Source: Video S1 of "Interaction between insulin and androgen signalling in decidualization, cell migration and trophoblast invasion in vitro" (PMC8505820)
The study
The authors treat primary human endometrial stromal cells from healthy volunteers with MPA and db-cAMP to decidualize them in vitro, with or without insulin and/or androgens, and test marker expression, cell size, cell migration and trophoblast spheroid invasion.

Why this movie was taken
It is the condition without insulin or DHT in the co-culture invasion assay. Stromal cells were decidualized for 6 days, the medium was changed, and one spheroid made from 3,000 HTR-8/SVneo cells (a first-trimester trophoblast line) was placed on the confluent layer. No decidualization agents or hormones were present during filming. Single panel, phase contrast, no fluorescent markers, IncuCyte S3, 4x objective. The printed clock runs from 0 h to 1 d (24 h), although the methods describe a 16 h assay; the frame interval is not stated. Scale bar 400 µm. The file is identified from its caption; no label in the frames gives the treatment.

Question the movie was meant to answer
How do the spheroid and the area it covers on the decidualized stromal layer behave over time when no insulin or DHT was given?

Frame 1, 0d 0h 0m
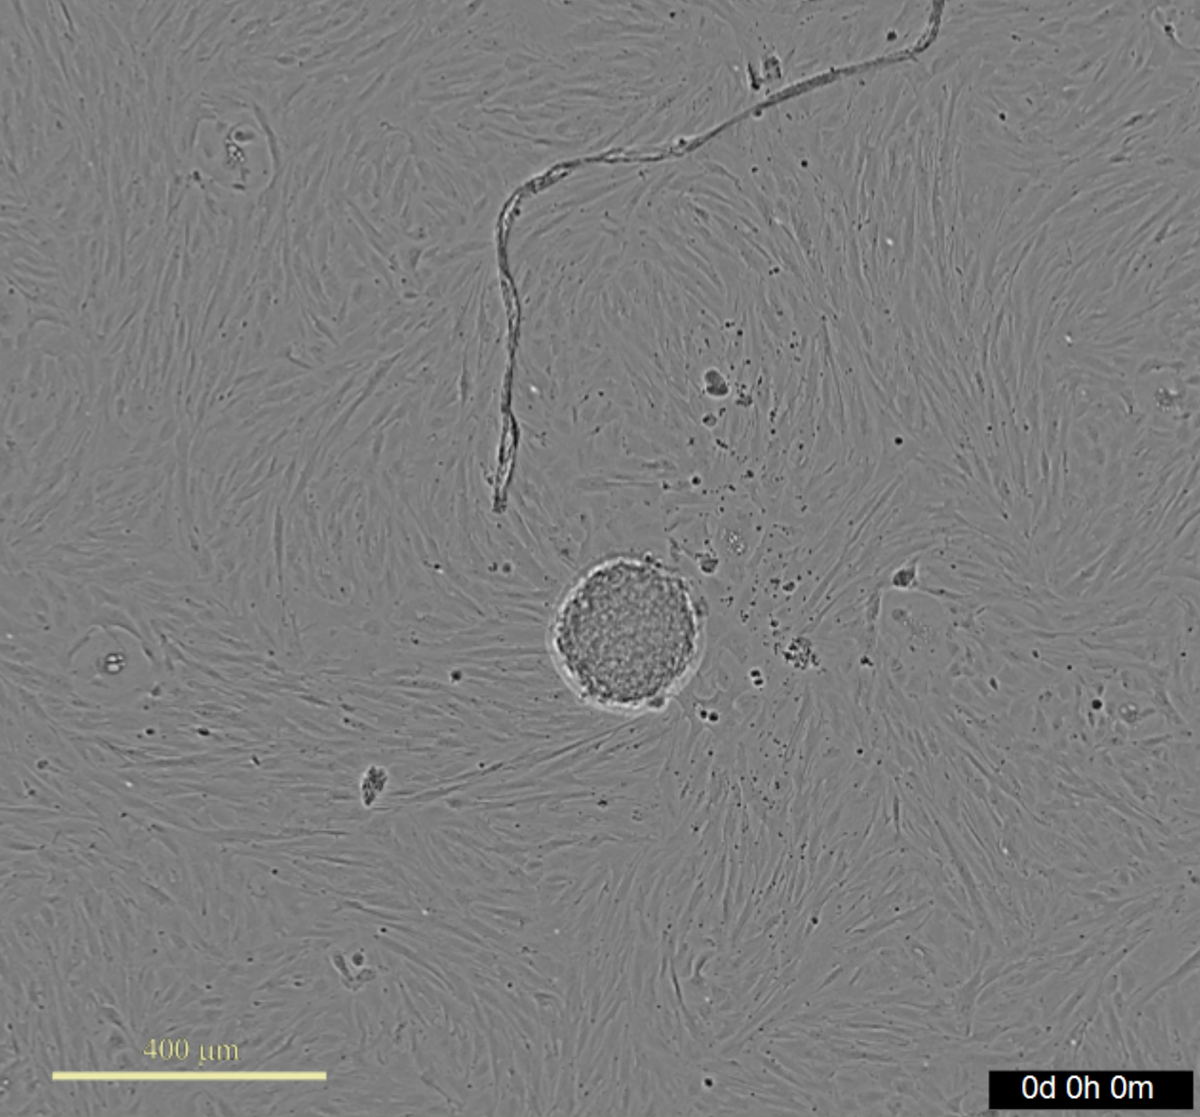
The spheroid stands in for an implanting embryo's trophoblast, and the stromal layer for the maternal decidua. Normally, progesterone and cAMP signalling turn endometrial stromal fibroblasts into secretory decidual cells that remodel their matrix and move around the embryo. Trophoblasts, for their part, attach through integrins, loosen from their neighbours and migrate out using proteases. Expansion can therefore come from either partner: HTR-8/SVneo cells crawling outward, or stromal cells giving way. With no labels, phase contrast reports cell shape and thickness, so it can show covered area but not identify molecules or prove depth of invasion. This condition, without insulin or DHT, gives the reference for the hormone-treated layers.

At time zero the trophoblasts are still held together by cell-cell adhesion in a compact ball about 220 µm across, with a sharp, bright-rimmed edge and no cells spreading from it. The ball is probably resting on the layer or only just attached. The stromal cells beneath form a confluent sheet of aligned, swirling bundles, with no visible gap opening around it. Most remain slender and spindle-shaped rather than rounded like classic decidual cells, though shape alone cannot tell how far they have decidualized. The small dark bodies nearby are probably loose or dying cells and fragments.

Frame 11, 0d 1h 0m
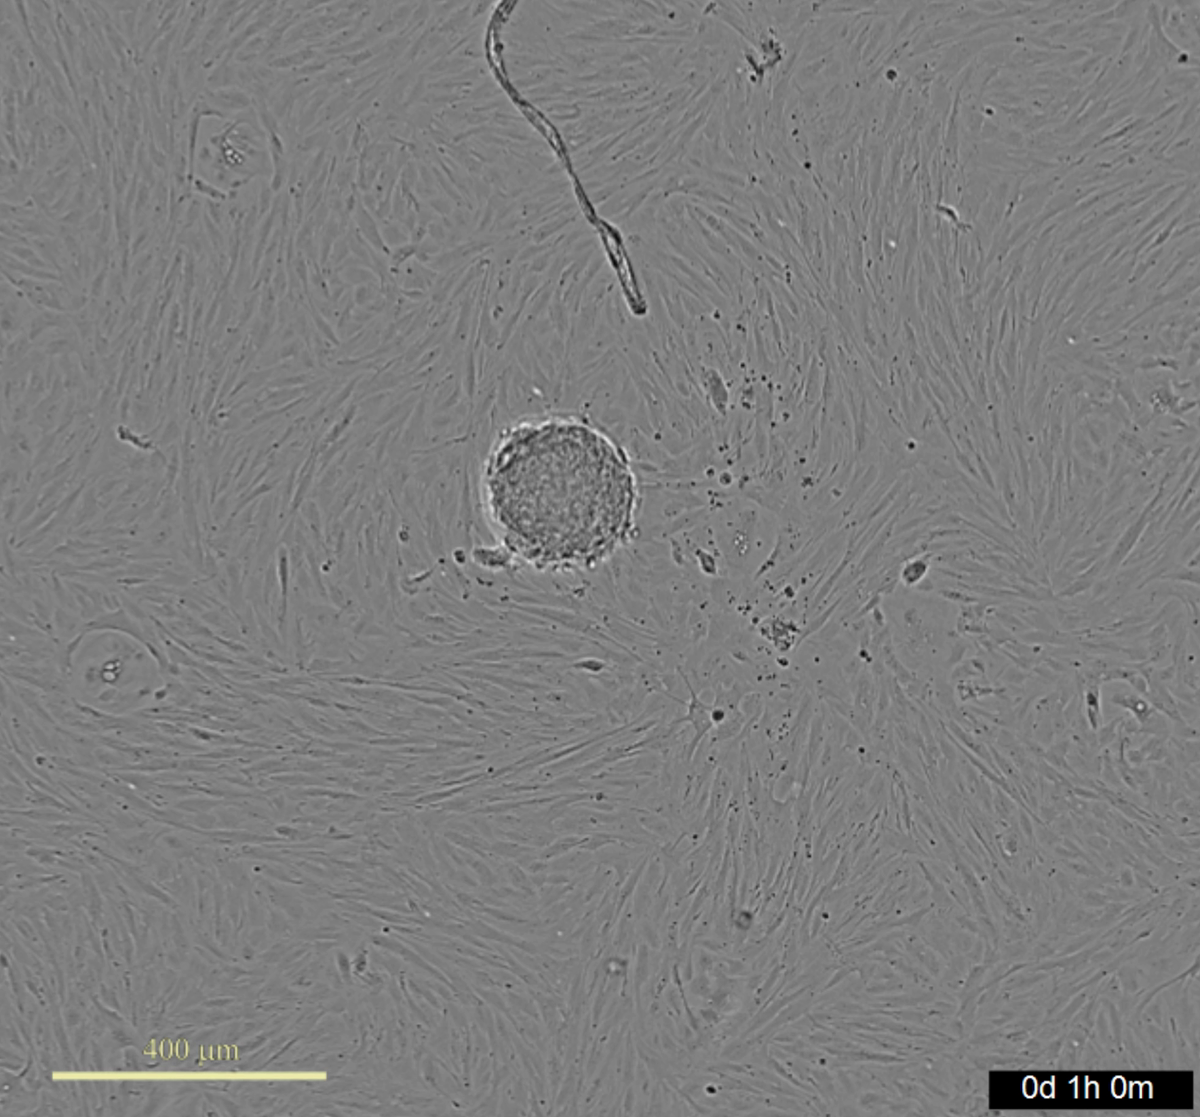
The spheroid has not yet anchored firmly to the stroma: within the hour it shifted about 230 µm, roughly its own diameter, while landmarks in the stromal layer stayed in place. Crawling at that speed as an intact ball is unlikely. It was probably rolled or carried by medium movement, as the loose fibre also moved, so the earlier option of "only just attached" now looks less likely than simply resting there. The stroma it uncovered remains continuous, with no clearing left behind.

The trophoblasts still hold together, and the ball's diameter is almost unchanged, so there is no expansion yet. Its margin is more uneven, with small rounded bumps and an elongated body against one side. These could be surface cells loosening to probe the stroma, or loose cells it has touched. Nearby, a rounded body has become elongated, suggesting that at least some of the loose bodies are living cells beginning to attach, not only debris.

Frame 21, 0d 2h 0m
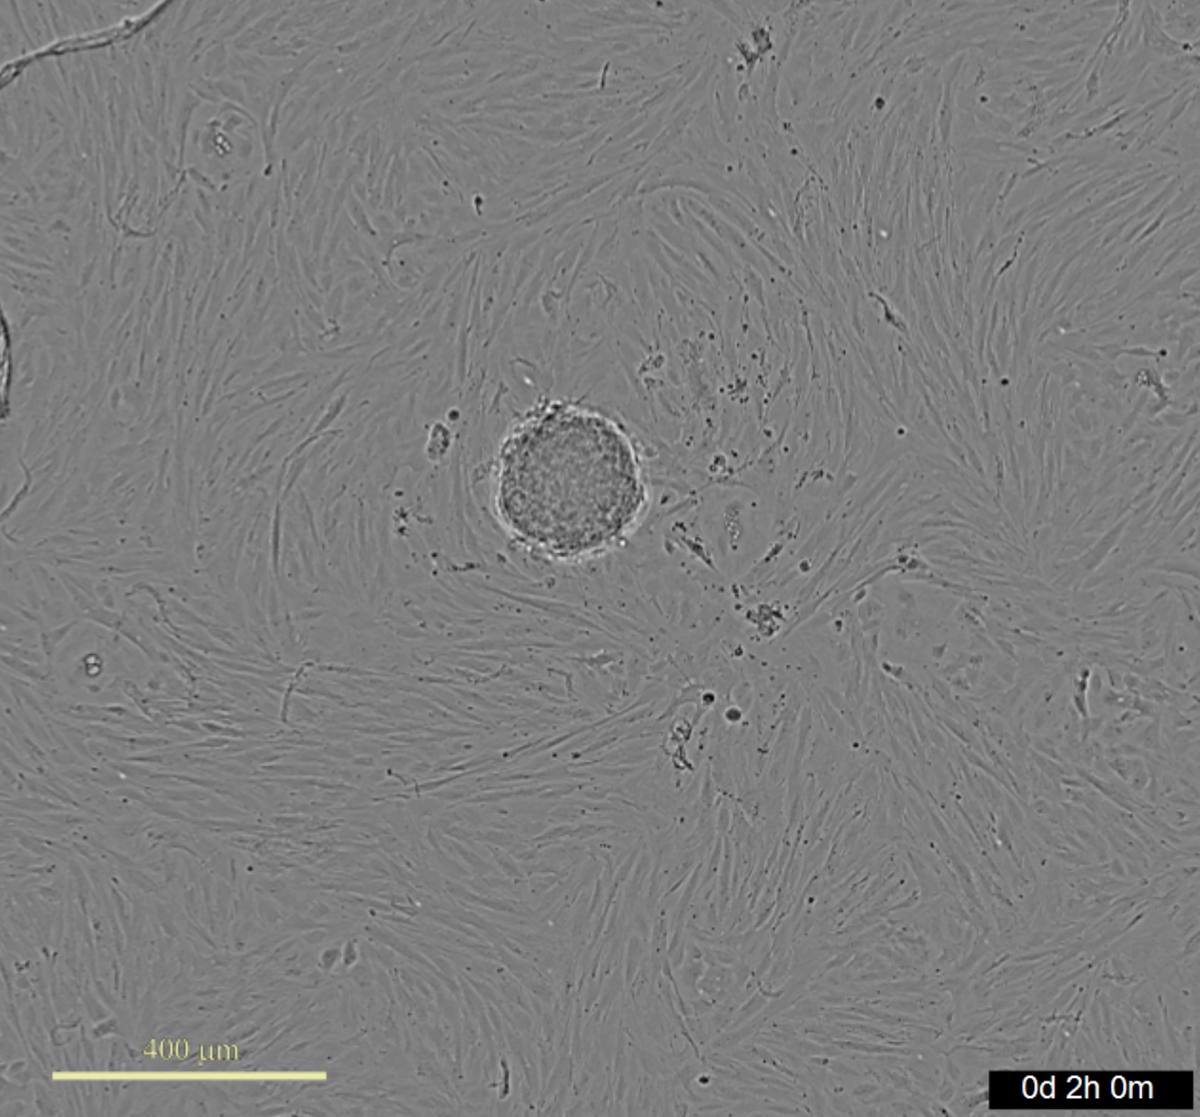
The spheroid is probably starting to adhere to the stroma. After allowing for a small shift of the whole field, it moved only about 30 µm relative to stromal landmarks, against roughly 230 µm in the hour before. The loose fibre was swept far across the field in the same interval, so the medium was still moving while the ball largely held its place. Early integrin-mediated contacts could explain this, but resting friction or weaker local flow could too.

The trophoblasts remain cohesive: the ball is still about 210–215 µm across, with no outgrowth and no clearing in the stroma. Its upper margin carries a new cluster of small bumps and fine projections, which may be surface cells probing the layer or fragments stuck there. The elongated body that touched its side is gone, and a similar body lies apart from the ball, which favours a loose cell or clump over an emerging trophoblast. Several dark bodies now lie along the stromal bundles, some perhaps spreading cells and others debris.

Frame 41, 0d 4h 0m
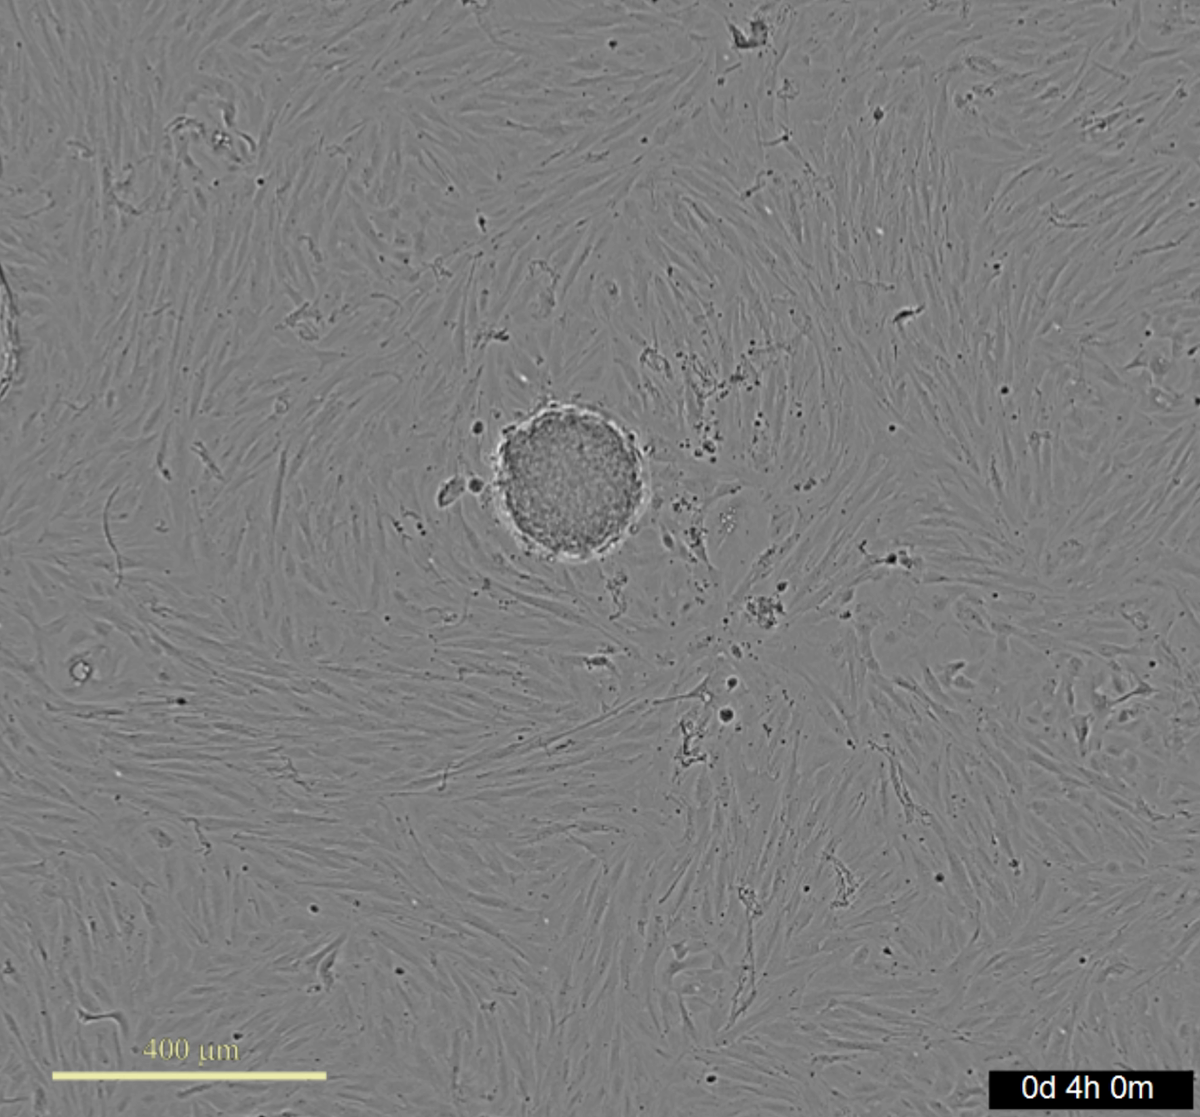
The spheroid is now holding its place on the stroma, which strengthens the case for early attachment. Over two hours it kept its position to within a few micrometres relative to stromal landmarks, while most of the loose fibre left the field and only a stretch remained at its margin, so the medium was probably still moving. Integrin contacts are a likely anchor, though the ball's weight and friction could still contribute.

Attachment has not yet become spreading. The trophoblasts still form a ball about 215 µm across, and no cells extend onto the stroma. The cluster of projections on its upper margin has largely gone, favouring stuck fragments or transient surface activity over the start of outgrowth.

Beside the ball, a loose clump has shifted and now appears as a rounded and an elongated body; these may be living cells separating, but drift is possible. The stroma remains confluent with no clearing. More thin, branched dark shapes lie across it, perhaps cell processes or debris, so they are not clear evidence of stromal retraction.

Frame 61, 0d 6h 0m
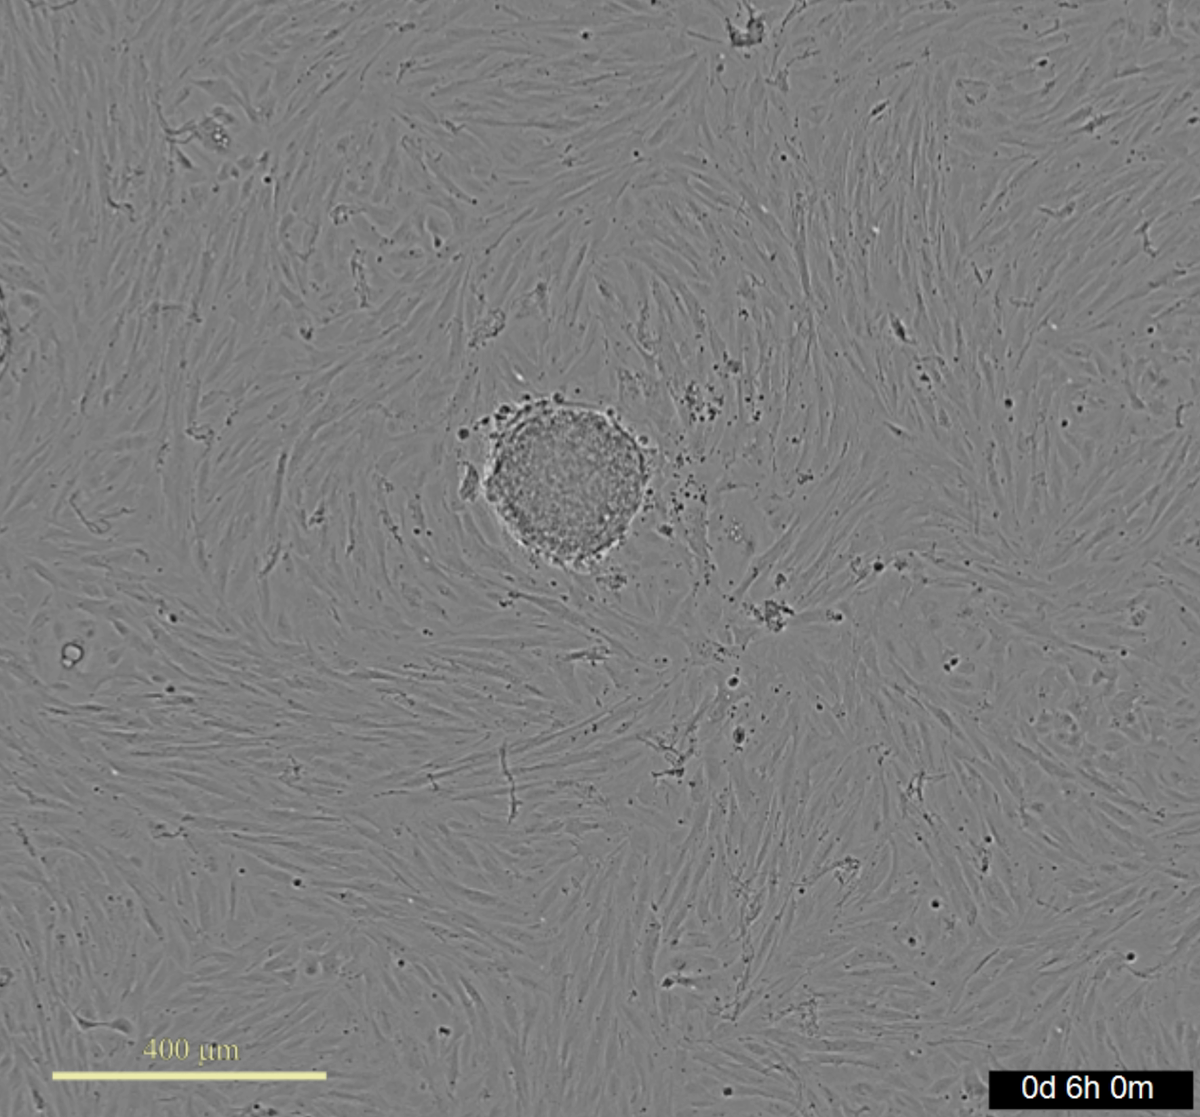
The spheroid has probably begun to flatten onto the stroma, the first step from attachment toward spreading. Its trophoblast mass widened steadily over both hours, from about 215 to 235 µm across, a gain of roughly a fifth in covered area, while it stayed in place on the layer. The bright rim thinned and the cells inside became easier to distinguish, both of which fit a lower, less steep dome. Lower cells probably gain grip through integrins and actin-driven protrusion while cell-cell adhesion still holds the mass together. Loosening of the ball or a slight focus change could contribute, and proliferation alone seems too slow.

No trophoblasts have clearly crawled out. Rounded bodies now line part of the margin, but several were already loose nearby, so they may be collected fragments or shed cells rather than invaders. The stroma remains confluent, with no clearing. Many branched shapes on it moved or vanished, which favours loose material or weakly attached cells over stromal retraction.

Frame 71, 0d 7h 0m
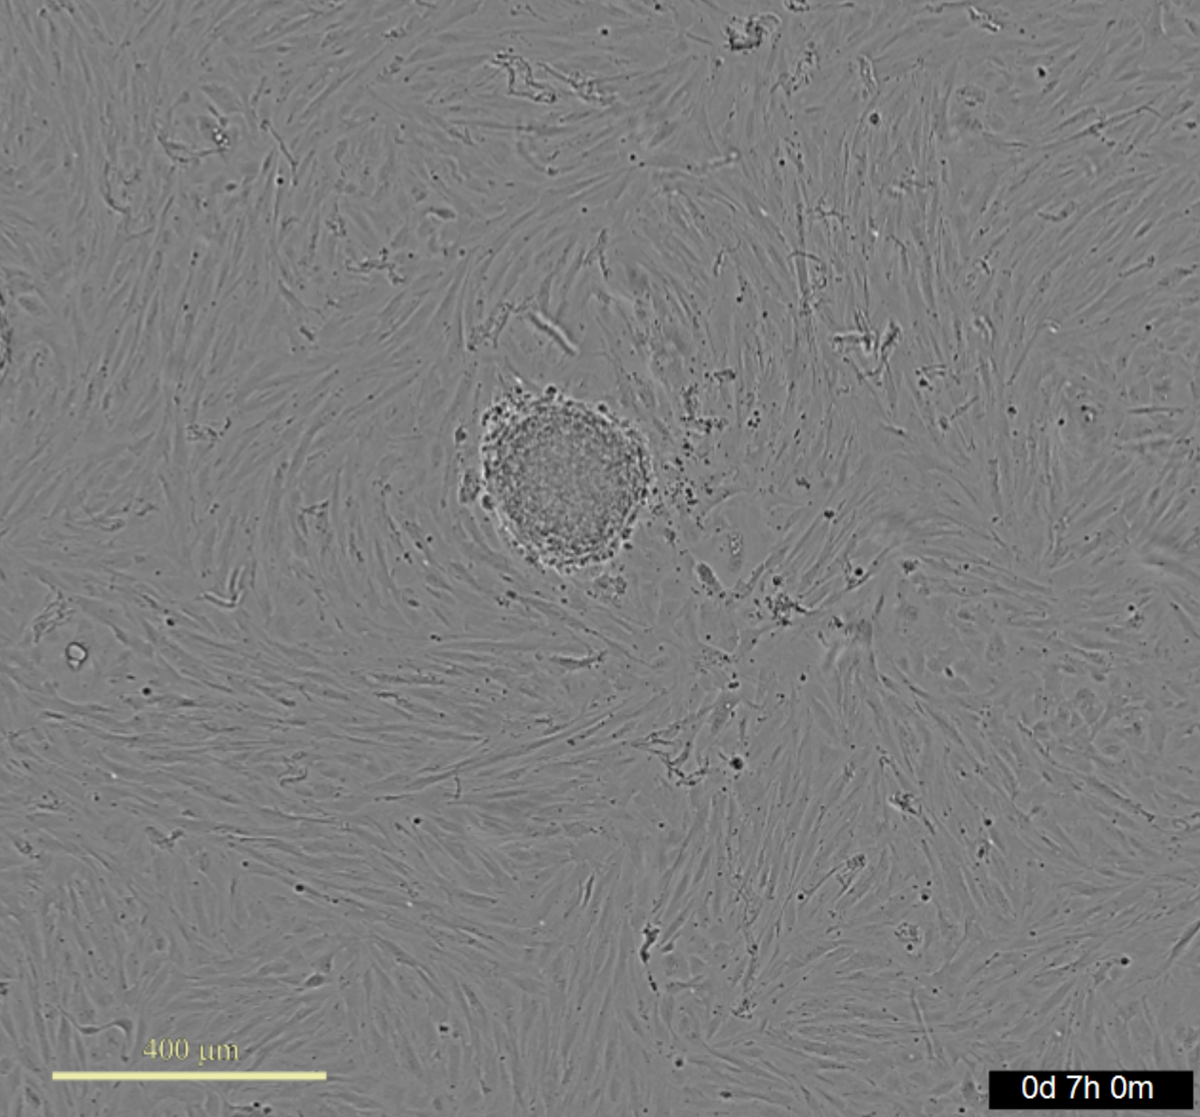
The trophoblasts are probably continuing to flatten and are now loosening at their edge. The mass widened from about 235 to 245 µm across, roughly a tenth more covered area, while its centre stayed put on the stroma. That is a small step for one hour, but it continues the earlier trend. The border is no longer smooth: individual rounded cells stand out around much of the rim, while the centre stays finely textured and compact. This fits outer cells gaining grip on the stroma and easing their cell-cell adhesion before the core does, though focus could add to the contrast.

Growth is least even at the upper-left edge, where a cluster of small bodies now merges with the margin. Loose bodies already lay there, so the cluster may combine collected cells with trophoblasts pushing outward. No elongated cells clearly crawl away yet. The stroma remains confluent up to the edge with no clearing, so its cells are not visibly retreating. Fresh, partly blurred bodies elsewhere are probably floating material.

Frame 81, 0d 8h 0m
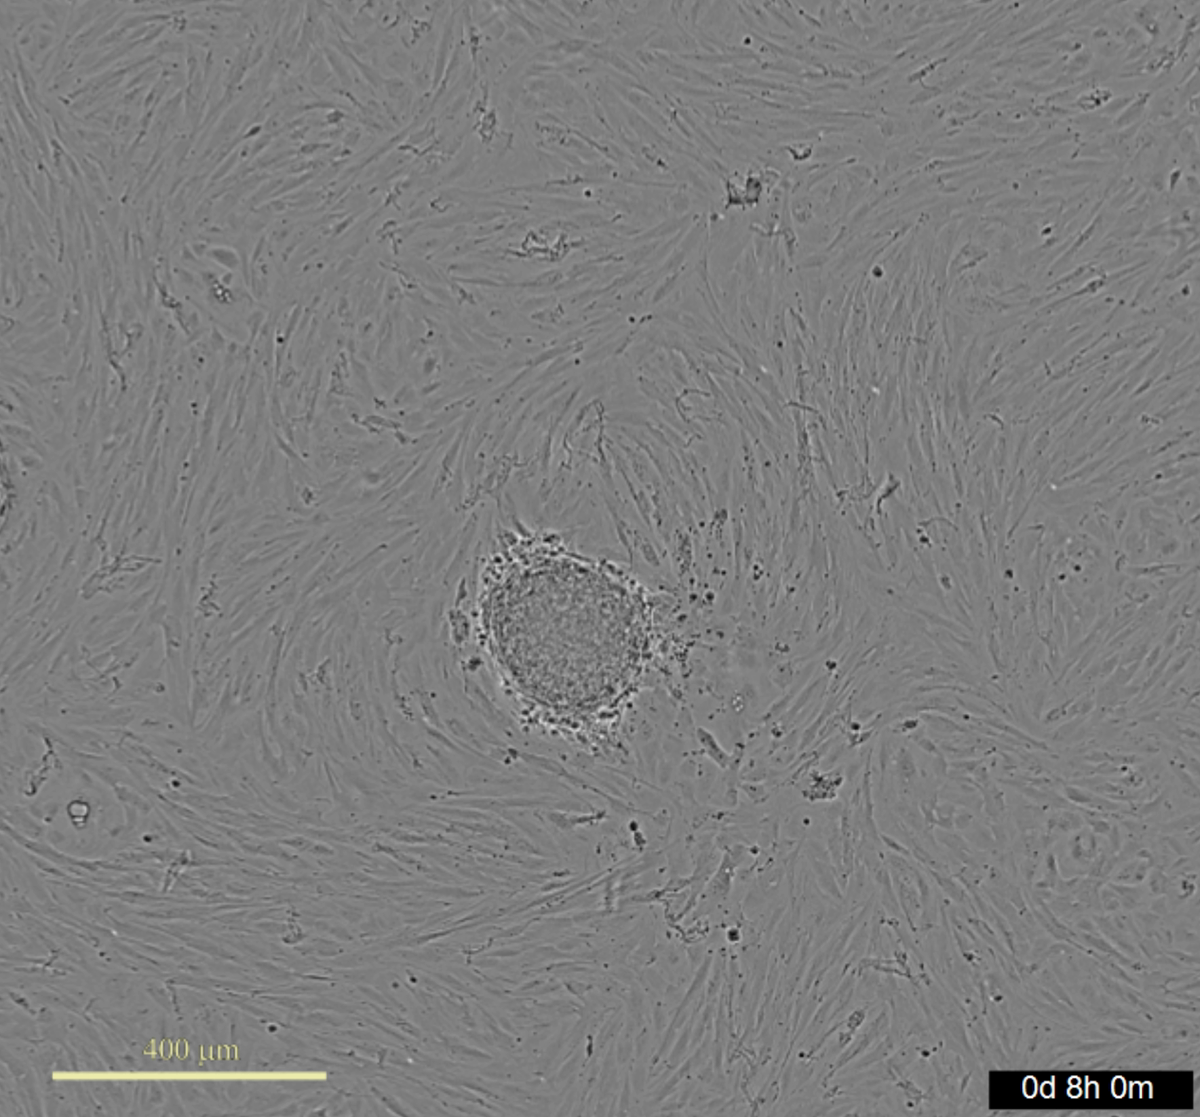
The trophoblast mass now seems to be passing from flattening to early outgrowth. Its outer cells are separating into a loose fringe, while the core stays compact and finely textured at about 230 µm across. The whole field shifted in this hour, but the spheroid kept its place among stromal landmarks to within about 10 µm, so it remains anchored.

The fringe is uneven: it reaches roughly 50 µm beyond the core at the lower edge and also thickens at the upper-left and right. Edge cells probably ease their cell-cell adhesion and pull themselves outward with integrin grip and actin protrusions. At the lower edge, however, a clump that lay just outside the margin now merges with the fringe, and bodies already beside the right margin have joined it too. Some of the added covered area is therefore probably captured or shed material.

The stroma remains continuous beside the fringe, with no clearing, so visible retreat of stromal cells is not driving this expansion.

